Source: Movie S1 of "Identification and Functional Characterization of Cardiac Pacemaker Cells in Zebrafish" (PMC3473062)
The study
The authors ask whether the transcription factor Isl1 has a role in the rhythm of the zebrafish heart. They compare isl1 mutant embryos (isl1K88X) with their siblings by high-speed video, and also study gene expression and electrical activity in the heart.

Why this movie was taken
It is the control recording, an isl1 sibling embryo (called wild-type sibling in the text) at 2 days post fertilization, to be compared with a matching movie of a mutant. The living embryo was mounted in 0.25% agarose with anaesthetic and kept at 28.5°C. Single panel, greyscale, apparently transmitted light, with no fluorescent marker described. Ventral view, anterior to the left. The heart has an atrium and a ventricle, but neither is labelled in the frames. Recorded at 150 frames per second and played at the same rate, so motion is at natural speed; 395 frames, about 2.6 s. No clock or scale bar is visible.

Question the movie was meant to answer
How does the heart of a sibling embryo beat at this age: where does each contraction start, how does it proceed, and what are the rate and rhythm?

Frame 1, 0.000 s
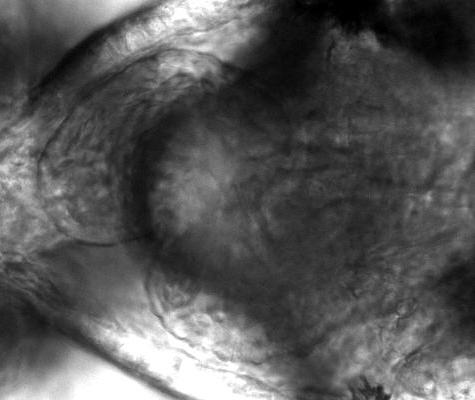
This is a working two-chambered heart. At 2 days the zebrafish heart has looped, and blood normally enters the atrium from the sinus venosus, crosses the atrioventricular canal to the ventricle, and leaves through the outflow tract. In other work, pacemaker cells at the venous pole fire spontaneously. The impulse spreads through gap-junction-coupled atrial cardiomyocytes, slows at the canal so the atrium can empty, then sweeps the ventricle, with calcium entry driving each contraction. This sibling sets the baseline for asking whether Isl1 is needed for that rhythm: where each beat starts, how it travels, and how regularly it recurs.

Two parts of the heart bulge into the clear pericardial cavity ahead of the dark yolk. The large anterior part, with its dense, textured wall, is probably the ventricle. The more posterior part, on the opposite side of the midline and running back along the yolk, is probably the atrium; its paired contours may be myocardium and an inner endocardial layer. The order of contraction should test these identities. The anterior chamber's broad, rounded outline suggests it is relaxed and at least partly filled, but one still frame cannot show whether either chamber is filling or emptying, so the phase of the beat remains open.

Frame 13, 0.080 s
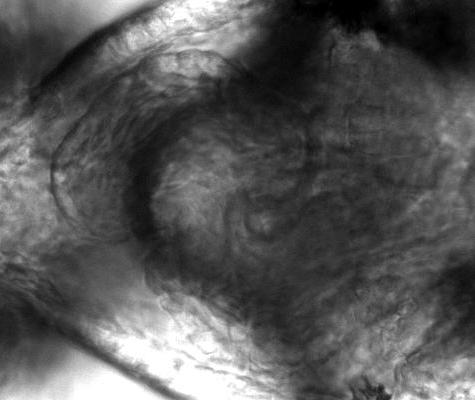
The atrium finishes emptying into the ventricle, and the ventricle then starts its own beat. The posterior chamber is already shortening when the interval opens: its free wall draws toward the yolk and wrinkles until about 0.04 s. Over the same time the anterior chamber swells, its shoulder and hind wall pushing outward over the yolk until about 0.06 s while blood-cell-like profiles pack densely behind its wall. One chamber growing as the other collapses fits atrial loading of the ventricle, so the first identities, posterior atrium and anterior ventricle, hold up. Venous blood moving across the yolk toward the posterior chamber points the same way.

The ventricle's front wall starts to pull back near 0.04 s, before its hind wall has stopped advancing. That may be the first sign of ventricular contraction, although a filling ventricle shifting rearward as a whole would look similar. Deeper, near where the chambers probably meet, a curled contour tightens as the atrium empties; it could be the canal or the fold beside it.

After about 0.05 s the atrial wall edges outward again. Calcium removal is probably already letting its myofibrils lengthen while the ventricle begins to shorten.

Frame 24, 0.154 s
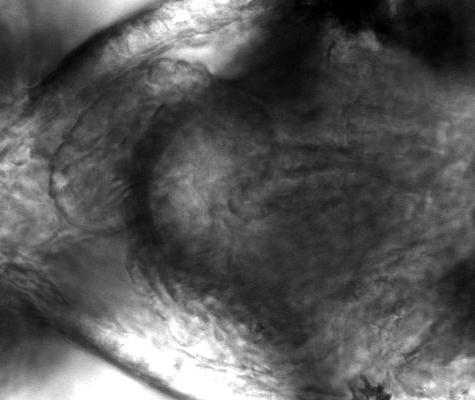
The ventricle ejects while the atrium refills from the veins. The ventricle's left shoulder draws inward steadily and opens clear pericardial space behind it, and its hind wall retreats forward across the yolk. The profiles inside, probably blood cells, stream from the hind part toward the front, as expected if blood is leaving toward the head, although the outflow tract itself cannot be made out.

The front wall has already pulled back and hardly moves now, so shortening is uneven: the shoulder and hind wall do most of the visible work in this phase.

The atrium's free wall bulges outward again while blood moves across the yolk into it. Its myocardium is probably relaxed after calcium removal and distended by venous return, perhaps helped by the contracting ventricle pulling on the canal. The curl where the chambers probably meet opens and flattens among long streaks, consistent with the junction being stretched as the ventricle shortens.

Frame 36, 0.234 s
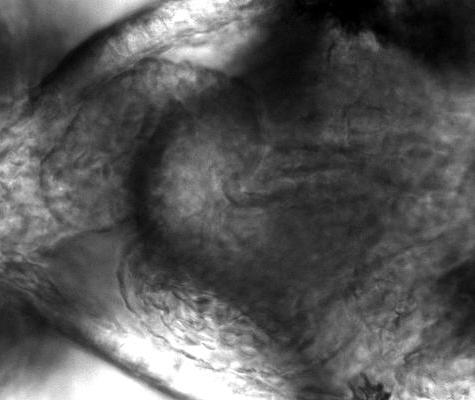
The ventricle ends its contraction and starts to relax as the atrium reaches full stretch. The ventricle's hind wall, a rounded contour over the yolk beside the shoulder, retreats to its smallest outline near 0.20-0.22 s and then holds; the shoulder is most drawn in near 0.20 s and begins to spread again. The front wall has been moving forward throughout, so relaxation, or a forward shift of the whole ventricle, shows there first.

The atrium's free wall rounds outward until about 0.21 s, then holds, with two separated contours that may be myocardium and endocardium. Oval profiles that shift inside are probably blood cells, which favours true filling by venous return over simple elastic rebound.

Neither chamber is shortening much at the end of the interval. The atrium is loaded and waiting for the next impulse, and the slight early spread of the ventricle suggests that it begins to refill by recoil before the atrium pushes blood into it.

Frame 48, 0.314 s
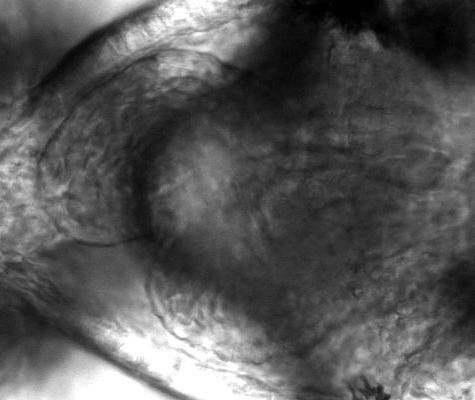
The atrium contracts, beginning at its venous end. Its hind edge, next to the veins crossing the yolk, draws inward from about 0.25 s, while its front tip stays fully rounded until about 0.28-0.29 s and then collapses quickly. The shortening therefore sweeps from the inflow toward the free front end in roughly 0.04 s. In other work the embryonic pacemaker forms a ring at this venous pole (PMC7914448), so the direction fits an impulse starting there, although the movie records movement and not electrical activity.

Blood moving across the yolk toward the atrium nearly stops as the venous end tightens. That may limit backflow while the rest of the chamber squeezes; the profiles in the lumen, probably blood cells, crowd forward and then blur as it narrows.

The ventricle is relaxed and takes the load. Its shoulder spreads and its hind wall pushes back over the yolk, steadily from about 0.27 s. Near the probable junction of the chambers a sharp oblique edge appears and begins to curl as the atrium empties.

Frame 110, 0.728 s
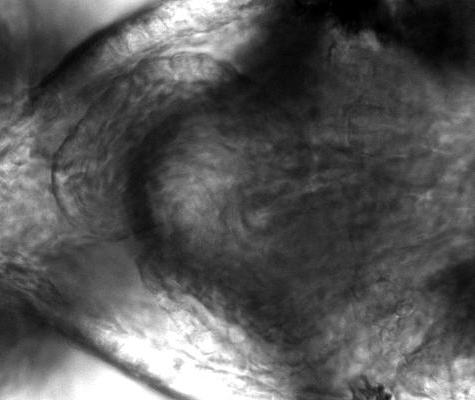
The heart completes one beat and enters the next without a dropped or extra contraction, each ventricular beat following an atrial one. The atrium finishes collapsing near 0.35 s, refills until about 0.53 s, tightens again at its venous end near 0.56 s and at its front tip near 0.60 s, and is collapsed by about 0.67 s. The cycle is about 0.316 s, close to 190 beats per minute.

The ventricle's front wall starts back near 0.35 and 0.67 s, about 0.1 s after the atrium's venous end and 0.07 s after its front tip. This lag lets the atrium load the ventricle first. In other work, slow conduction at the atrioventricular canal delays the ventricle from 36 h onward (PMC8558220); the lag seen here is mechanical and is consistent with that.

Within the ventricle the front wall moves first, and the shoulder and hind wall draw in afterward, until about 0.52 s in the first beat. The order could follow conduction, but tilt of the heart could contribute. By 0.728 s the ventricle is ejecting and the atrium has just begun to refill.

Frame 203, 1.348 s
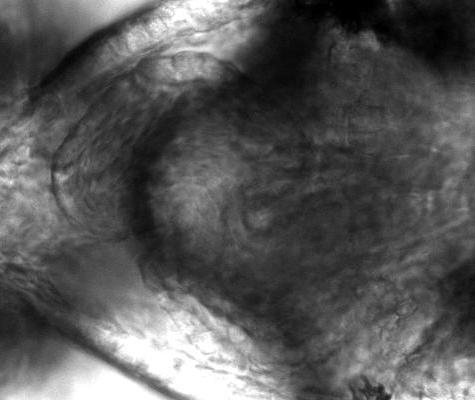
The heart runs through two more beats at an unchanged rate and returns to the state it held at 0.728 s: an ejecting ventricle and an atrium just starting to refill. Contraction of the atrium's venous end starts near 0.87 and 1.19 s, one cycle of about 0.31 s apart, near 190 beats per minute. That regularity suggests one dominant pacemaker that recovers fully between beats, though it is not itself visible.

In both beats the atrium's front tip follows its venous end by about 0.04 s, near 0.91 and 1.23 s, so each contraction travels the same way. In the second beat the atrium fills with blood-cell-like profiles until about 1.19 s, then collapses quickly between 1.23 and 1.30 s. As it empties, similar profiles crowd behind the ventricle's wall, as expected if that blood is passing forward.

The ventricle's front wall pulls back from about 0.98 and 1.30 s, and in the first of these beats its left shoulder is fully drawn in by about 1.12-1.16 s. The repetition suggests an ordered contraction along a consistent path, although rocking of the heart could still contribute.

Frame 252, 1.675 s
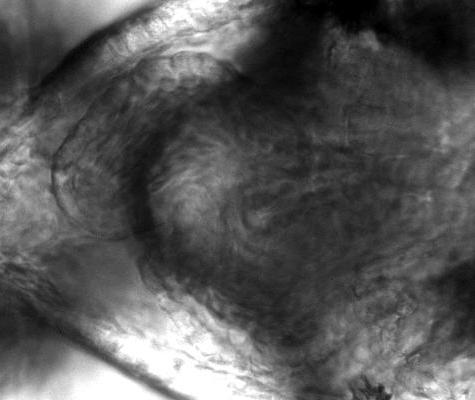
The heart completes one more ordinary cycle and returns to nearly the same state, so its steady pacing holds. The interval is 0.327 s against a cycle of about 0.316 s, so the atrium is slightly further into refilling at its end than at its start.

The atrium is stretched and crowded with probable blood cells inside its two wall contours near 1.50 s. Its venous end then tightens while the free wall nearer the front bulges a little further before shortening itself, from about 1.55 s. This late swelling is probably blood pushed forward by the part already contracting, as expected when a wave of shortening starts at the inflow. The chamber has largely collapsed by 1.62 s.

Over the same time the ventricle's left shoulder and hind wall swell and similar profiles become dense behind its wall, as if receiving that blood. Its front wall starts back near 1.61 s, while the shoulder is still broad at 1.675 s. The lag gives the atrium time to load the ventricle before it contracts, though no single cell is followed through the canal.

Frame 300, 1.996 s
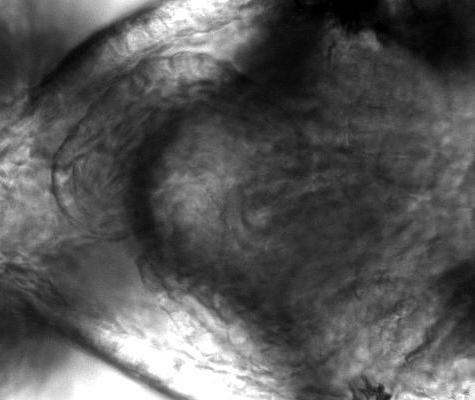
The heart completes one more ordinary beat and returns almost exactly to its earlier state after 0.321 s, close to its cycle of about 0.316 s, near 190 beats per minute. The rhythm stays regular, as expected if one pacemaker dominates.

The atrium fills with blood-cell-like profiles, and near 1.83 s its edge beside the veins is the first part to move, bending inward and sweeping forward while the front tip is still round. The tip starts to draw in near 1.87 s and the chamber is largely empty by 1.93 s. A moving edge that sweeps in the same direction in each beat is better explained by shortening than by a change of focus. The venous end moves back out near 1.91 s while the tip is still collapsing, so relaxation also appears to follow the route of contraction.

The ventricle's front wall has re-expanded by 1.84 s. Its shoulder and hind wall swell as the atrium empties, and the front wall is retreating again from about 1.93 s. Relaxation and contraction both show at the front before the shoulder, which could follow conduction order or reflect rocking.

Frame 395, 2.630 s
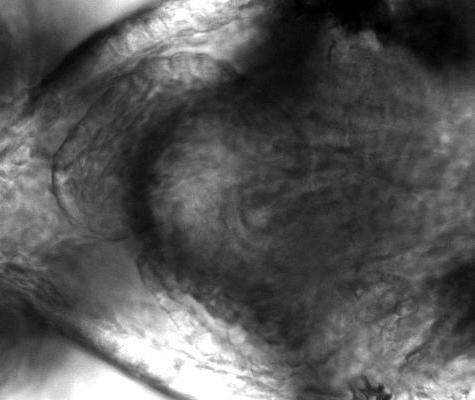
The heart holds its rhythm to the end of the recording: the matching states at 1.996, 2.316 and 2.630 s fit two more cycles of about 0.316 s, roughly 190 beats per minute, with no pause. Such even spacing suggests one dominant pacemaker, although electrical activity is not recorded.

Both beats again start at the atrium's venous end, near 2.14 and 2.46 s, and reach its front tip about 0.04 s later. In the last beat the edge beside the veins is already drawn inward at 2.48 s while the front tip is still full of probable blood cells; the tip draws in from about 2.50 s and the chamber is largely collapsed by 2.55 s. Blood crossing the yolk toward the atrium slows sharply as the venous end tightens and moves again as it reopens, so the contracting inflow may act as a brake on backflow.

Similar profiles densely pack the ventricle at 2.55 s, and its front wall retreats from about 2.57 s. That sequence fits atrial loading followed by a delayed ventricular contraction. No cell is followed through the canal, but the direction of blood from the veins into the posterior chamber identifies it as the atrium.

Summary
The sibling heart works as a two-chambered pump paced at a steady rate. The posterior chamber along the yolk is the atrium and the anterior one the ventricle: blood streams across the yolk into the posterior chamber, the anterior chamber swells as the posterior one empties, and blood then moves forward through it toward the head. The companion recording of a mutant shows the same layout and route. The ventricle lies on what would be the embryo's left in an unmirrored ventral view, whereas the atrium is normally left-sided at this age (PMC7914448), so the image may be mirrored.

Each beat starts at the atrium's venous end, near 0.25, 0.56, 0.87, 1.19, 1.50, 1.83, 2.14 and 2.46 s. It reaches the front tip about 0.04 s later, and the atrium then collapses within about 0.06 s. The ventricle, loaded meanwhile, begins to pull back its front wall about 0.1 s after the venous end moved; its shoulder and hind wall follow as it ejects and the atrium refills. In other work a pacemaker ring sits at the venous pole (PMC7914448) and the canal delays conduction (PMC8558220).

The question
The movie largely answers it. Rate and rhythm are clear: eight evenly spaced fillings in the kymograph, a cycle of about 0.316 s, about 190 beats per minute, and no pause or extra beat in 2.6 s. The origin is visible as movement: at 2.476 s the edge beside the veins is already drawn in while the front tip is still full. The sequence is clear: compare the collapsing atrium and full ventricle at 0.000 s with the refilling atrium and drawn-in ventricle at 0.154 s. Electrical origin, conduction speed and Isl1's role are not shown by this control recording.

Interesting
1. Blood crossing the yolk nearly stops as the venous end tightens, and the atrial wall nearer the front bulges slightly before it shortens. A wave starting at the inflow could both brake backflow and push blood forward. The timing is fairly certain, its effect on backflow is not. Tracking labelled erythrocytes across the inflow would test it.

2. The ventricle's front wall moves back before its shoulder and hind wall. This could reflect a fixed conduction path, or the whole ventricle shifting as it fills. I am confident of the order and unsure of the cause. Fast calcium or voltage imaging, with contraction uncoupled, would separate them.

3. A curl near the probable junction of the chambers tightens as the atrium empties, stays tight at 0.728, 1.675 and 2.630 s while the ventricle starts to eject, and is flattened at 0.154 s. Its timing suits the atrioventricular canal or the fold beside it. The phase-locking is clear, the identity a guess. Light-sheet imaging of labelled endocardium and blood would test it.

